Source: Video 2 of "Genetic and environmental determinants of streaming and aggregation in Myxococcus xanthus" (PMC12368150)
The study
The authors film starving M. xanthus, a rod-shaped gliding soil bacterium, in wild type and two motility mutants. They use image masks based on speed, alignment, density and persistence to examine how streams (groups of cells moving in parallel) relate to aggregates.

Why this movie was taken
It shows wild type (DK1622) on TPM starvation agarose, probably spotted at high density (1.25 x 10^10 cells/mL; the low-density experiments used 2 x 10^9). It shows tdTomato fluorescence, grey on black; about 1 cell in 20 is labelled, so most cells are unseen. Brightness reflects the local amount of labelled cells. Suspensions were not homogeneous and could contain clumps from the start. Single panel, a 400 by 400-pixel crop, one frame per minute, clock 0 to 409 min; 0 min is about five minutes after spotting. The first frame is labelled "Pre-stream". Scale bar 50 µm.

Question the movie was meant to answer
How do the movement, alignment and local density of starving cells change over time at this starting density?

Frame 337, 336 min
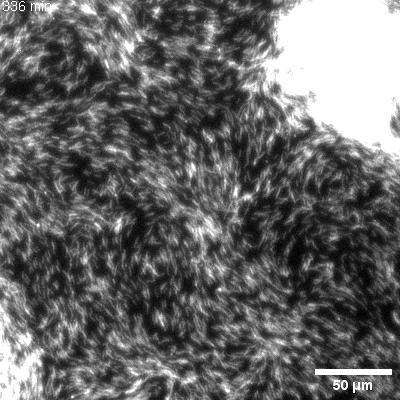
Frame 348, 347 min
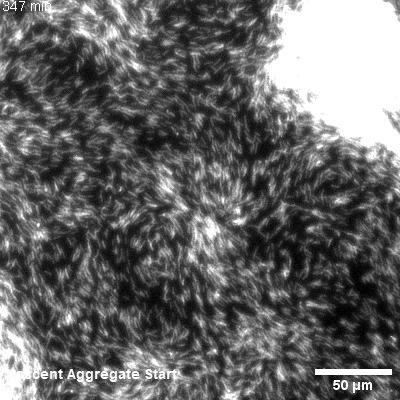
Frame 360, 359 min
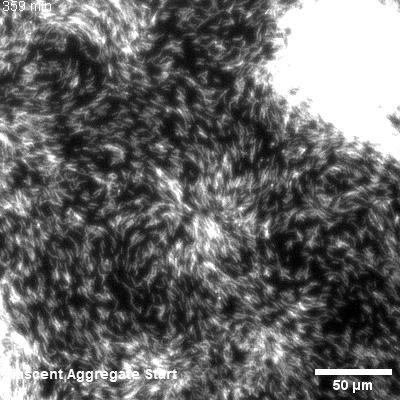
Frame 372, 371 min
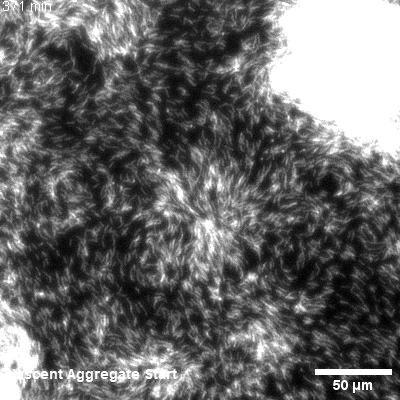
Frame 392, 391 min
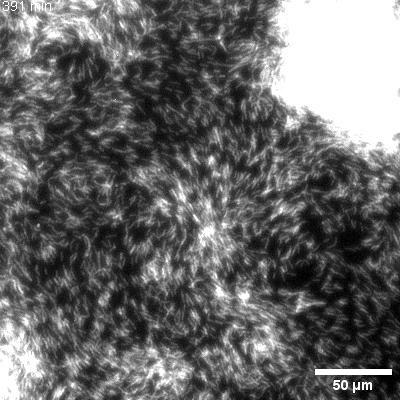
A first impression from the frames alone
Cells gather where rods converge in splay, while the neighbouring whorl at the same density does not. Frames: from about frame 331 the knot forms where the fan's rods converge. The whorls just beside it in the left-hand pocket (around frames 211-258, 305, 325-329, 343-348) curl and open without becoming denser than their surroundings. By frames 360-375 rods radiate from the knot upward into the fan and down to the left, so it looks closer to a radial aster than to a simple comet. Established: comet-shaped (+1/2) defects are reported to draw M. xanthus cells in and promote layers. Inference: splay geometry, possibly a near-radial +1 arrangement or a merged pair of +1/2 defects, may select the aggregation site, while bend-dominated whorls let cells pass. This side-by-side contrast is not explained by the background. It is one field, and the upper-left whorl is a partial counterexample.

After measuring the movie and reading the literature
A fan beside the heap; whorl fills later
In one film of starving Myxococcus, cells pile up beside a long-lived fan of converging rods, but the lower part of the neighbouring whorl, sparser at the start, nearly doubles in brightness later, and in four wild-type films fan-like centres did not gain measurably more than whorl-like ones.

When Myxococcus starves, rods that had glided in aligned bands begin to heap up. The first reader saw a heap form where rods converge in a fan, beside a whorl that stayed thin, and proposed that splay selects aggregation sites while whorls let cells pass. The tests that would settle cause, net inflow and layering, cannot be made from these files.

The heap is real: about 100 to 183 grey levels between frames 301 and 370 while the field dims slightly. It is the aggregate ringed in Fig. 3C, and the crop was centred on it by design. A fan is real too, its apex about 20 um beside the heap.

The contrast is weaker than it looked. The future heap was already denser, 92-105 against 55-64 in the whorl. The lower whorl later fills, 73 at frames 351-360 to 124 at 391-400, with rods still circling; its upper part gains little, and it never reaches the heap's peak. The upper-left whorl nearly doubles. So both whorls I followed gained, after the reader's comparison ended.

The heap is not a topological aster. Winding is zero in 10 of 10 windows from frame 251 to 350, though the code recovers synthetic asters, vortices and half-defects. The partly radial look strengthens after frame 371, once the heap exists.

The fan stood for over 100 minutes without a heap; then separate sites brightened together. Figs S2 and S3 show a similarly timed fall in stream cover across replicates. A field-wide developmental switch is my inference.

In Video 3 a fan also lies at the site; in Video 4 I see none. In four wild-type films, 115 radial and 123 tangential centres gained similarly (0.054 v 0.033 log units, p 0.47), as in six aggregation-phase settings.

Some results lean the other way. Radial order correlates weakly with later gain in 15 of 16 windows and on average in 5 of 5 films, and this film's centres favour splay. But in the three high-density films radial order correlates at least as well with density 30 minutes earlier, so there it marks lasting density rather than predicting gain; this does not hold in the two low-density films, one of which never aggregates.

The authors already report that similar defects occurred without aggregates and most aggregates lacked an obvious defect; Han et al. find +1/2 defects favour layers without guaranteeing them. What is left is a null splay-versus-whorl comparison and a small, untested bias.

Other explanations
1) Splay selects the site and bend lets cells pass (about 12%). For: fan beside the knot here and in Video 3; weak positive radial correlation in 5 of 5 movies; main-movie centres favour splay in 5 of 6 settings. Against: 2 of 2 whorls later gain; pooled surveys null; Video 4 tangential centres gain at least as much in 5 of 6 settings; the past-density link is as strong in this movie; Video 8 shows the weak correlation without aggregating.
2) Distorted places of either kind gain modestly, as reported for +1/2 defects (about 12%; can coexist). For: HD wild-type centres 0.068 radial and 0.043 tangential v -0.002 at random points; both splay and bend correlate with gain in 2 of 3 Video 4 windows. Against: mostly Video 4; winding at the knot was 0 beforehand.
3) Traffic jam at a stream intersection as cause (about 4%). For: a fan meets a diagonal band here; Table S3 lists intersections among 50 HD aggregates. Against: configuration stood over 100 min first; authors find no consistent co-occurrence.
4) Optical, focus or display artefact (about 2%): opposed by checks.

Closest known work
Nearest opened: PMC12368150 (source). Same aggregate, and the same general answer that defects do not reliably mark aggregates. Left as new: only a splay-versus-whorl comparison, with a null pooled result, and the late gain of whorls in this field.
PMC11754464 (Han et al. 2025; passages read): +1/2 defects in thin M. xanthus layers draw cells in on average and promote layers, but polar fluctuations decide which do, and some form none. Same: convergence geometry is not sufficient. Differs: cell-scale, minutes, half-integer defects, thin layers.
Copenhagen et al. 2021: known through those two papers; not found by search, not opened. PMC11135144: abstract only.

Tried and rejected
Aster or paired +1/2 at the knot: winding 0 in 10 of 10 windows, frames 251-350, with synthetic positive controls. Local splay and bend maps: mixed sign across windows and movies. Radial order as predictor: 15 of 16 windows positive but small, 3 at p <= 0.05 uncorrected; controlled for surroundings, 32 of 45 positive, but matched or exceeded by the link with past density in the 3 HD movies. Centre survey: null when pooled in 6 of 6 settings. Artefacts: none found that explain the knot. Not run: velocity or polarity flux (reversing, crowded, partly labelled cells at 1 frame/min) and layering (no phase or height channel).

